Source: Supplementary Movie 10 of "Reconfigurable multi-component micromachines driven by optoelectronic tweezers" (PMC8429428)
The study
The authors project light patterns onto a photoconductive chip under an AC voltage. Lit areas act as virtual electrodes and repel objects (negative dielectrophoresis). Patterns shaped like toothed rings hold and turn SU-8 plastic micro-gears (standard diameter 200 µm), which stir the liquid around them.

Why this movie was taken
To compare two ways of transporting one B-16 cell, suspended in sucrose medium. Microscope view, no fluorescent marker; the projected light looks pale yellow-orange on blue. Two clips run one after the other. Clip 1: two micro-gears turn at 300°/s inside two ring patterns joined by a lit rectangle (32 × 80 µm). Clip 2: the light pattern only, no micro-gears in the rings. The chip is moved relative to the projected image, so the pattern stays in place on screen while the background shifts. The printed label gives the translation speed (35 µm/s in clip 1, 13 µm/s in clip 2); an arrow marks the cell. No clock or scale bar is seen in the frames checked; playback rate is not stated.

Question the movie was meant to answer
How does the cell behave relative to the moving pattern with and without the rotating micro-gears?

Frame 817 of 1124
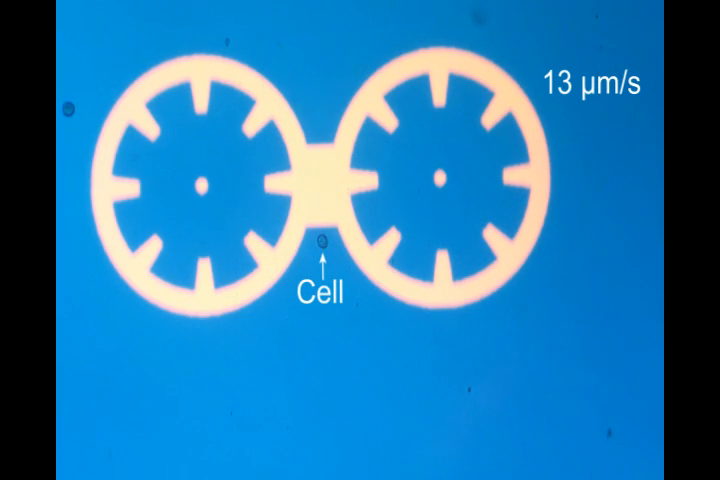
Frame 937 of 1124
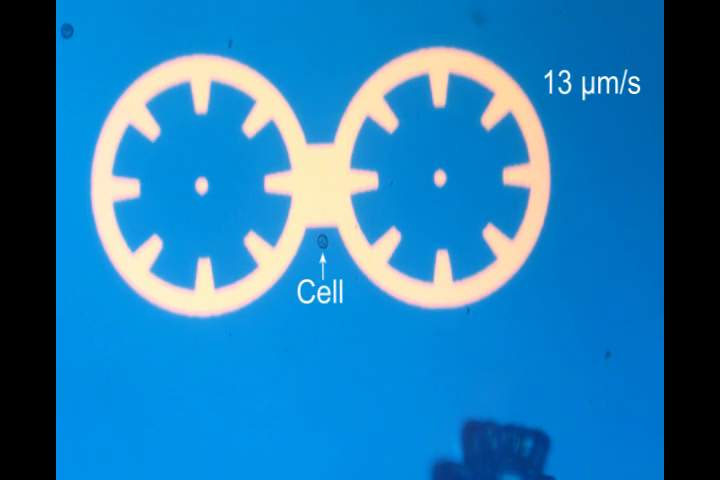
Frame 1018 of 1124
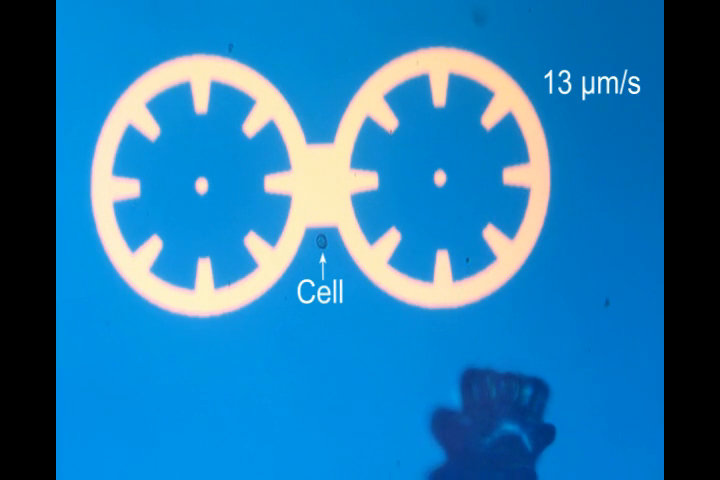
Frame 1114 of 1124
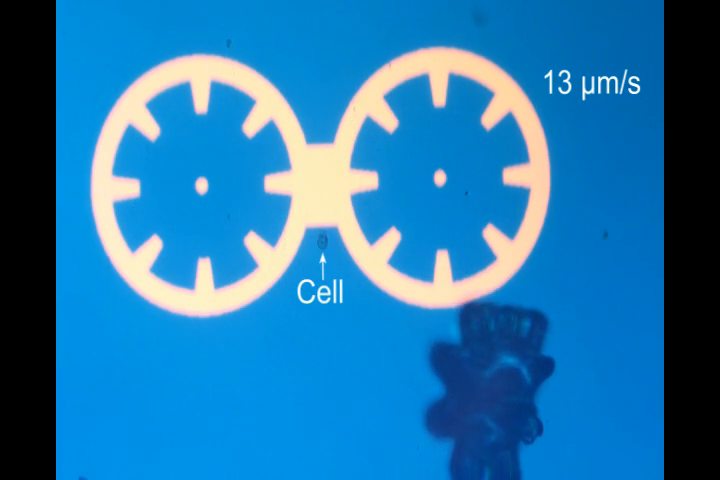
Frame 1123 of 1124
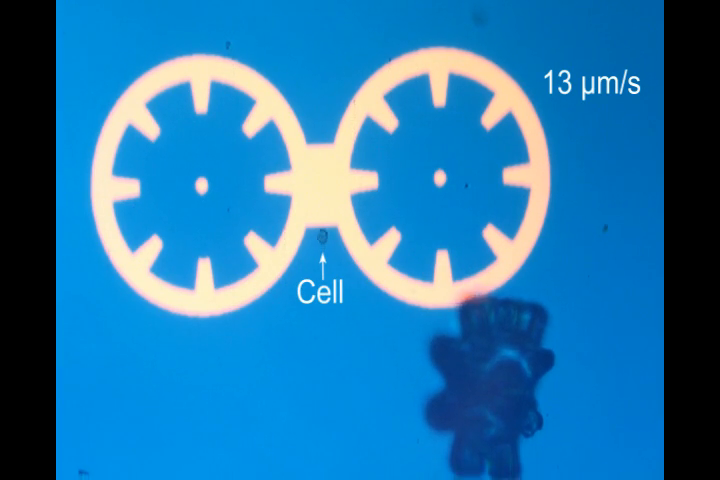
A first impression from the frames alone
The light-only cell becomes unsteady, in swings too large for the changes in drag. Seen: after a long steady gap of about 7 µm, the cell swings between about 2 and 10 µm from the bridge and ends near 2 µm. Its look changes from a compact ring to a paler, grainier body and back to darker and compact. The chip does not slow during the outward swing. Inference: a changed force or mobility is needed, such as rolling, lifting off the surface, altered membrane polarizability, or stick and release on the chip. Lift-off would matter because both field gradient and drag change with height. This could be an early sign of how light-only transport fails.

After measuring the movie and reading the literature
Light-pushed cell lurches; its pallor is compression ghosting
In one light-only run, the one cell that had kept a steady distance from the pushing light lurches about 6 micrometres ahead once, slows to about a quarter of the chip's speed and falls back almost to the light; measured chip speed does not explain this, and the striking "pale, grainy" look is mostly a video-compression double image.

This rests on one cell, one light-only run and one large surge. Height, voltage and adhesion were not recorded, so the cause cannot be tested here.

A B-16 cell is pushed by light alone: negative dielectrophoresis repels it from a lit bridge while drag pushes it back, so its distance from the bridge reports force over drag. For most of the clip that distance is steady to about 0.5 µm, with occasional outward moves of 1-2 µm. From about frame 1041 the scatter rises fivefold. The cell wanders sideways, surges about 6 µm outward at 1071-1083, pauses, retreats to within about 2 µm by 1107, steps out again and retreats. The first reader's swing is real.

Chip speed does not explain it. Two specks and a debris cluster give matching speeds, modestly uneven and about 10% faster late on. During the surge the chip runs at or above its mean, which should push the cell inward, not outward. Relative to the chip, the cell reaches 1.8 times chip speed and later drops to about 0.3, against 0.67-1.27 before. When the chip stops completely in clip 1, that cell moves out only about 3.5 µm, an imperfect yardstick because gears were turning.

The change of look mostly fails. The pale, grainy body at 1109-1117 appears in one step, keeps the old top edge, and is better fitted as a mixture of two displaced copies: compression ghosting. It also makes the size of the last outward step uncertain. A subtler rounding remains in 2 of 4 outward steps, consistent with rolling.

The favoured reading is intermittent floor contact with rolling (about 0.45, inference). Against it: rounding is not consistent, the cell never fully stops, and release from sticking cannot carry it past its usual gap. Faint marks on its path looked promising, but only one survived a stricter test, and 19% of random tracks meet a mark. Slight lift-off remains open, since a few micrometres would be invisible, though nothing resembles the defocused lifted bead of Movie 11. An unrecorded voltage change also remains open.

The paper gives only speeds and forces for this experiment (Fig. 4; text; supplements). Cell rotation in optical dielectrophoresis is known (PMC3540069), and chip friction is a recognised nuisance (PMC9322627). What is left is one gap-and-speed trace. The clip ends before any failure, so "early sign of failure" is untested.

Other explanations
1) Slight lift-off (less wall drag): about 0.2. FOR: explains the overshoot; the paper's simulated field has a strong z component at light edges (Supp. Fig. 2c). AGAINST: no defocus at the surge, contrast rises slightly, unlike the lifted bead of Movie 11. A few µm would be invisible.
2) Changed bias voltage or other unseen force: about 0.15. Light brightness is constant but voltage is not shown. Does not by itself explain sideways drift or rounding.
3) Dark debris, which resembles the flipped gear of Supp. Fig. 2e (inference), disturbing field or flow: about 0.1. FOR: it reaches the right ring at about 1105-1123. AGAINST: roughly 150 µm away, keeps pace with chip specks, and swings begin earlier.
4) Chip-speed changes as sole cause: below 0.05; poor correlation and wrong sign at the surge. Fluid motion itself was not measured.
5) Membrane or viability change: below 0.05; its main visual support is ghosting, but no dye or electrical test exists.
6) Codec or tracking artefact: below 0.05 for the 1071-1107 swing (clear single outlines); very likely for the pale look at 1109-1117.

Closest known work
Nearest, opened (passages): PMC3540069. Mouse cells including melan-a melanocytes rotate while stationary or translating in optical DEP. Same: cell rotation under light-driven DEP. Differs: no cell pushed at a held gap, no slowing or overshoot.
PMC8429428 (source, opened): same clip, speed and force only; beads lifted in z.
PMC9322627 (opened, passages): adds BSA to reduce bead friction and adhesion to the chip, and describes escape from ring patterns. Same: floor friction is recognised. Differs: beads, no swing analysis.
Not opened (abstract openings only): PMC9229272, cell self-rotation measurement; PMC7345979 and PMC8645848, cell viability under optical DEP and in sucrose.
"Escape from an Optoelectronic Tweezer Trap" (Opt. Exp. 2018, cited by the source) was searched for but not found, so overlap with it is unchecked.
Left as new: only a measured gap-and-speed trace of one cell.

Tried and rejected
Chip speed as driver (13 lags, three chip-fixed markers): rejected as sole cause. Focus drift, light flicker, pattern shift: none found. First tracker clipped the cell's top at row 239 and was replaced (then 12). Obstacles on the path: suggestive at first, weakened by the random-track test. Ghosting: supported at 1109-1117; a blend fit at 1081 was poor (R2 0.52), so that swing is not a ghost. Rounding with every outward step: rejected, 2 of 4. Complete stall: rejected, lowest ratio 0.24. Dominant rhythm in chip steps: none.

